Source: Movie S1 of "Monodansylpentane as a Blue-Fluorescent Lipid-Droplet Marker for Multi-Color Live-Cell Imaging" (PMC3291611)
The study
The authors test monodansylpentane (MDH), a commercially available dye excited with violet light, as a possible marker for lipid droplets (the cell's neutral-lipid stores) in living cultured cells, and ask whether it can be used together with green and red fluorescent reporters.

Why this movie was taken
It is a two-colour live-imaging test of the dye. Human HepG2 cells were transfected with EGFP-tubulin (green, reports tubulin, the protein of microtubules) and stained with MDH (shown in cyan; the staining protocol is 100 µM in PBS for 15 min, then washing). According to the methods, MDH is excited at 405 nm and collected at 420–480 nm, EGFP is excited at 488 nm and collected at 500–550 nm, and live cells are imaged on a confocal microscope at 37°C and 5% CO2. No other treatment is stated for this movie. Single panel with both colours overlaid; 15 frames, 30 s apart, about 7 min in total. No clock or scale bar is printed and the scale is not stated.

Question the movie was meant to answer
How are the MDH and EGFP-tubulin signals distributed in living cells, and what happens to each over time?

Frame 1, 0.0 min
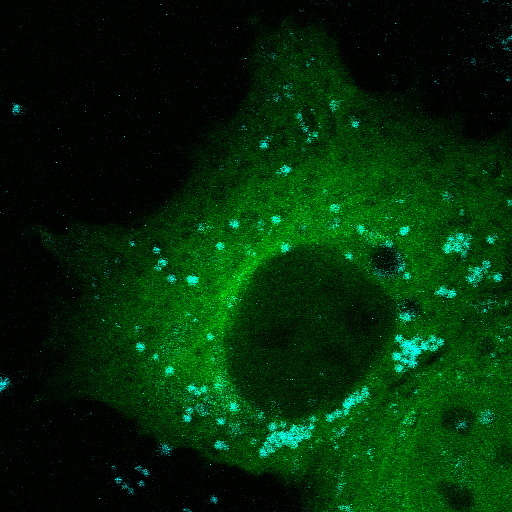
This HepG2 cell, from a human liver cancer line, stores spare fatty acids and cholesterol as neutral lipid in droplets, each an oily core enclosed by a phospholipid monolayer and coat proteins. In other work, dynein and kinesin motors act on droplets; in hepatocytes kinesin-1 carries them along microtubules to peripheral ER, which takes up their lipid (PMC9527339). MDH is expected to partition into the oily core. The movie tests whether it marks compact bodies separately from EGFP-tubulin, and whether both can be followed as the cell works.

At the start, the MDH-positive bodies sit as single puncta through the cytoplasm and as grape-like clusters. The two largest, similar in size, press against the nucleus, one at its right side and one below. MDH puncta also lie beyond the EGFP-positive cells, probably in untransfected neighbours, so they do not depend on EGFP spilling into the MDH channel. A faint MDH haze is strongest left of the nucleus, outside the tubulin band, so it is probably membranes or defocused droplets.

EGFP-tubulin fills the cytoplasm and is largely kept out of the nucleus, with a brighter band beside it. Much of it is probably unpolymerised. Beyond a slit at the lower right lies probably a second transfected cell, where curved tubulin bundles sweep around a rounded region. Two vacuole-like compartments beside the first nucleus exclude tubulin and carry MDH mainly at their edges, so they are probably not large droplets. Dark patches inside the second cell's rounded region could instead be nucleoli; one has an MDH spot near its middle.

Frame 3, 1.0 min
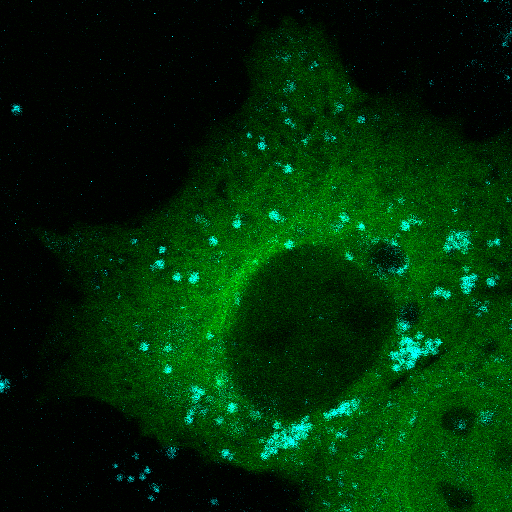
The MDH-positive droplets are moving individually through a cytoplasm that otherwise keeps its layout. Left of the nucleus, neighbouring single droplets shift by up to about one droplet width in the minute, some in opposite directions, and a few barely move. One above the nucleus goes further, nearly two widths toward the nuclear edge, mostly after 0.5 min. The nucleus holds still, so this is not stage drift. The short, uncoordinated steps fit jostling in a crowded, motor-stirred cytoplasm; the longer one may be a brief motor pull. At 30 s spacing, a fast run along a microtubule could be missed, and droplets in the upper protrusion rearrange too much to track with certainty.

The perinuclear clusters hold together while their outlines change; the elongated one shifts slightly along the nuclear edge. Their droplets are probably tethered or trapped together, with no clear sign of fusion. Droplets in the EGFP-negative neighbour also rearrange, so movement does not require EGFP-tubulin expression.

The tubulin band beside the nucleus persists, and neither EGFP nor MDH has lost signal, so nothing here suggests tubulin loss or appreciable bleaching yet.

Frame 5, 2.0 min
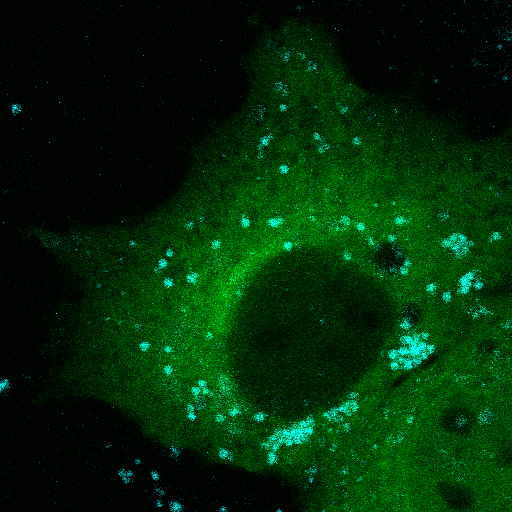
The droplet clusters behave as loose, changeable assemblies: one tightens while others loosen. In the cluster at the right side of the nucleus, the arm of droplets pointing away from the nucleus folds into the main mass by 1.5 min and stays there, whereas the bar-shaped cluster along the lower nuclear edge spreads into a looser row. Further out in the cytoplasm, an apparent doublet resolves into two separate droplets by 2.0 min. That argues against fusion there and fits reversible contact, though one droplet tilting out of the optical plane could look similar.

Single droplets move unequally. One above the nucleus advances in the same direction in both intervals, in steps of less than a droplet width. Further left, one of a pair closes on its partner by 1.5 min, then backs away by about two droplet widths within 30 s, while the partner returns only partway toward its earlier place. Such a reversal is more than the usual small jostling and is probably a brief motor pull, but the microtubules are too poorly resolved to show whether droplets follow them.

The perinuclear tubulin band persists but looks more diffuse, through slight defocus, bleaching or real rearrangement. MDH stays concentrated in droplets without obvious fading.

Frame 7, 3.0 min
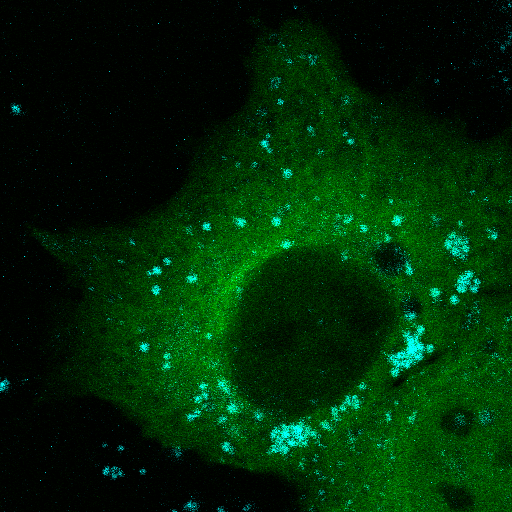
The droplet clusters keep remodelling without dispersing. The one at the right side of the nucleus stretches along the nuclear edge and sends a new arm toward the nearby vacuole, reversing its earlier tightening. The cluster below the nucleus goes the other way, rounding up from a bar by 3.0 min, while the smaller one next to it opens into a beaded row. Its droplets remain distinct there, which fits weak, reversible tethering better than fusion.

Single droplets also take longer, directed steps. One up and to the left of the nucleus travels outward about three droplet widths in the minute, two of them after 2.5 min. Three droplets further left shift too, all mostly after 2.5 min: one clearly outward, nearly two widths, the others by about one width, mostly sideways around the nucleus. Their close neighbour stays put. That argues against broad cytoplasmic flow, but moving together leaves room for a shared local push as well as separate motor pulls, and no microtubule track is resolved.

The perinuclear tubulin band looks crisper again, so its earlier blurring was probably focus rather than lasting disassembly. MDH remains concentrated in droplets.

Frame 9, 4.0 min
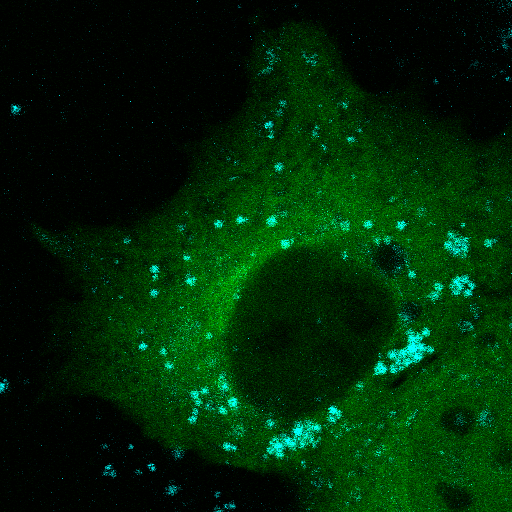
The droplet clusters keep exchanging contacts. The largest sends a row of droplets along the nuclear edge by 3.5 min, and by 4.0 min the leading droplets have gathered into a knot against the nucleus, joined to the rest by a narrow neck. Below the nucleus, the rounded cluster stretches into a bar again, while the beaded row beside it draws into a compact knot. Right of the nucleus, two separate droplets come together by 3.5 min and remain a distinguishable pair, so contact has not led to visible fusion. Such opposite changes in neighbouring clusters fit local pulls on weakly tethered droplets.

Single droplets change direction: the one up and left of the nucleus that had travelled outward now turns sideways, moving more than one droplet width along the row toward its neighbours by 3.5 min, then nearly pauses. Another at the base of the upper protrusion appears to jump outward, then pauses. Intermittent motor pulls, perhaps with a switch of track, could explain this, though droplet identity is less certain in the protrusion. The perinuclear tubulin band persists, slightly dimmer, probably from bleaching or focus.

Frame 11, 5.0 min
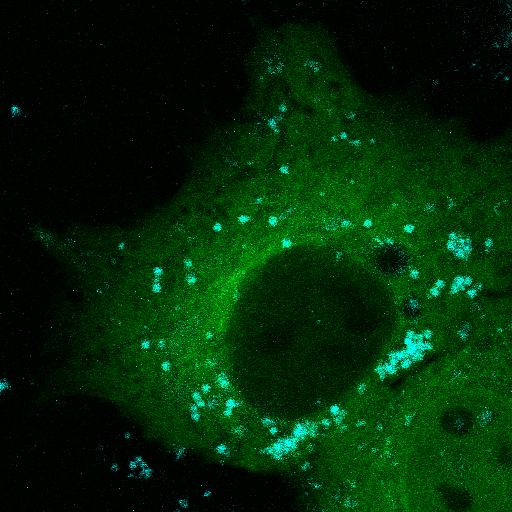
The droplets keep making and breaking contacts, and clusters now change in opposite ways within 30 s. In the largest, the knot against the nucleus rejoins the main mass by 4.5 min as the narrow neck fills in, leaving a compact bar. Further out, a ring-like cluster opens into an arc with droplets trailing from it by 4.5 min. Below the nucleus, the compact knot loosens and a bridge of droplets links it to the neighbouring bar by 5.0 min. These reversals again favour weak tethering over fusion, as individual droplets remain distinguishable in the looser groups.

At the smaller vacuole, MDH has stayed along the lower edge until now; it sits at the lower right by 4.5 min and over the upper part by 5.0 min, as if a droplet were sliding around the compartment, though another could have come into focus.

Left of the nucleus, two droplet pairs each draw closer, while above the larger vacuole one droplet shifts away from its neighbour in the row by about one and a half widths after 4.5 min. In the EGFP-negative neighbour, scattered droplets line up and then gather into a cluster, so clustering does not require EGFP-tubulin expression, although some could have entered from other focal planes. The perinuclear tubulin band persists, without resolved tracks linking it to these movements.

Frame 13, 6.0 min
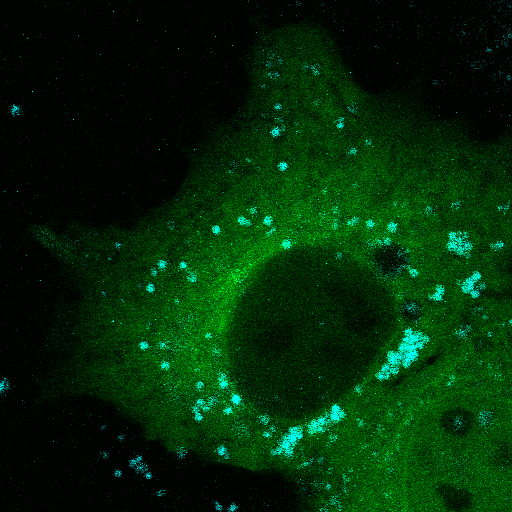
The droplets below the nucleus change cluster membership: the bridge fills into one continuous chain by 5.5 min, then breaks at a new point by 6.0 min, leaving the piece nearer the largest cluster bigger than the knot it grew from. Clusters probably trade droplets through temporary contacts rather than merging for good. The arc further out gathers its trailing droplet by 5.5 min and compacts.

Left of the nucleus, one close pair separates while its neighbouring pair stays together. Above the larger vacuole, the droplet that had shifted away returns about two and a half droplet widths by 5.5 min, then pauses; the next droplet in the row barely moves. At the base of the protrusion, two neighbours part after 5.5 min, apparently one outward and one inward. This favours separate, bidirectional motor pulls over flow.

At the smaller vacuole, MDH stays over the upper part, so its move away from the lower edge was not a one-frame flicker. It remains a diffuse patch over the tubulin-free area, as expected of a droplet lying slightly above, below or inside the compartment; this single plane cannot tell which. The tubulin band persists.

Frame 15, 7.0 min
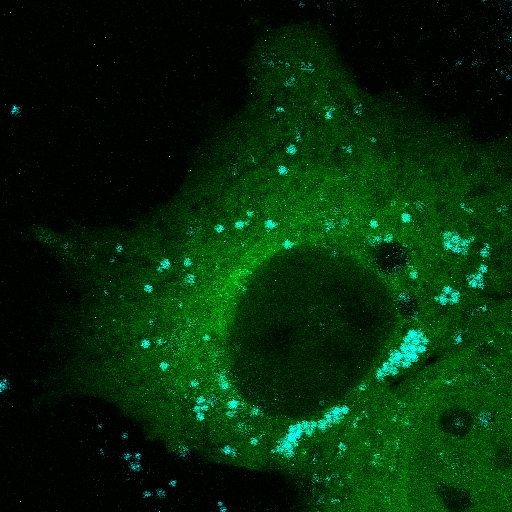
The droplet clusters continue to exchange contacts to the end. Below the nucleus, the broken chain closes its gap and is continuous by 7.0 min. Right of the nucleus, a small group grows into a ring of several droplets after 6.5 min as the neighbouring arc loses its lower end, so droplets may have passed between them, although arrival from another focal plane would look similar.

Some single droplets reverse repeatedly. Above the larger vacuole, the same droplet shifts away again by 6.5 min, over two droplet widths, then pauses, while its neighbour moves little. At the base of the protrusion, the outer of two droplets moves inward and almost touches the other by 6.5 min; both then part intact. This again fits intermittent, opposing motor pulls and brief contact without fusion.

At the smaller vacuole, MDH slips from the upper part to the upper left edge by 7.0 min. Movement around the rim favours an overlapping or adjacent droplet over a stained interior. Over 7 min, MDH stays concentrated in compact bodies, some mobile and a few nearly still, and the tubulin band persists, but without resolved microtubules or a motor inhibitor, transport along tracks remains an inference.

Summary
Lipid droplets hold the cell's neutral-lipid reserve, and in other work motors move them along microtubules while contacts with neighbours or organelles restrain them. Here, MDH-positive bodies, presumably droplets, behave as a mixed population in a cytoplasm whose overall layout stays steady. A few hardly move in 7 min; most take short, independent steps; some make longer moves of two to three droplet widths, such as one outward up and left of the nucleus by 3.0 min. Others reverse, including one above the larger vacuole between 5.0 and 6.5 min. Neighbours that stay put argue against bulk flow and favour intermittent motor pulls.

Clusters remodel without dispersing. The largest folds in an arm by 1.5 min, extends a knot along the nucleus by 4.0 min and ends as a compact bar. Below the nucleus, two clusters link by 5.5 min, separate by 6.0 min and rejoin by 7.0 min. Droplets stay distinguishable in looser groups, fitting reversible tethering, though fusion inside dense clusters cannot be excluded. The tubulin band beside the nucleus persists.

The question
MDH marks compact single and clustered bodies over a faint haze, while EGFP-tubulin fills the cytoplasm, is depleted from the nucleus and brightens beside it (0.0 min). Over time, MDH bodies move and regroup while total MDH signal stays within a few percent. The tubulin layout persists; its signal dips by about a tenth by 3.5 min and then partly recovers, which fits focus changes better than bleaching alone.

The movie answers clearly how the signals are distributed and that they can be followed together. MDH puncta in EGFP-negative neighbours, and a haze that is strongest away from the tubulin band, argue against strong spill of EGFP into MDH. The reverse cannot be tested in this overlay. It answers only partly how they relate: curved tubulin bundles show in the adjoining cell, but microtubules near the tracked droplets are poorly resolved, and no independent droplet marker confirms what MDH stains.

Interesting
1. The largest clusters sit to the right of and below the nucleus, away from the tubulin-rich band, throughout. If that band surrounds the microtubule-organising centre, dynein delivery alone would not explain them; ER or other contacts might hold them. In other cells, tight droplet clusters driven by perilipin-1 sat near that centre and survived microtubule loss (PMC3692517). The arrangement is clear in this plane, its cause uncertain. Test: z-stacks with centrosome and ER markers, then nocodazole or dynein inhibition.

2. One droplet at the upper nuclear edge barely moves from 0.5 to 7.0 min, but so do several left of the nucleus and one outside the EGFP-positive cells, while close neighbours travel. Stillness is therefore not special to the nuclear edge; these droplets may be anchored to ER or simply lack active motors. The immobility is fairly certain, the anchoring a guess. Test: faster tracking with an ER marker, and depletion of candidate tethers.

3. MDH at the smaller vacuole shifts from the lower edge to the upper part by 5.0 min and to the upper left by 7.0 min, as if a droplet were sliding around it. This could be chance crowding, contact or lipid uptake by lysosomes; I have low confidence in uptake. In the second cell, an MDH spot stays inside a dark patch that may be a nucleolus. Hepatoma cells, including HepG2, can hold nuclear droplets (PMC6349838), but a droplet above or below would look the same. Test: z-stacks with lysosome, DNA and droplet-coat markers.

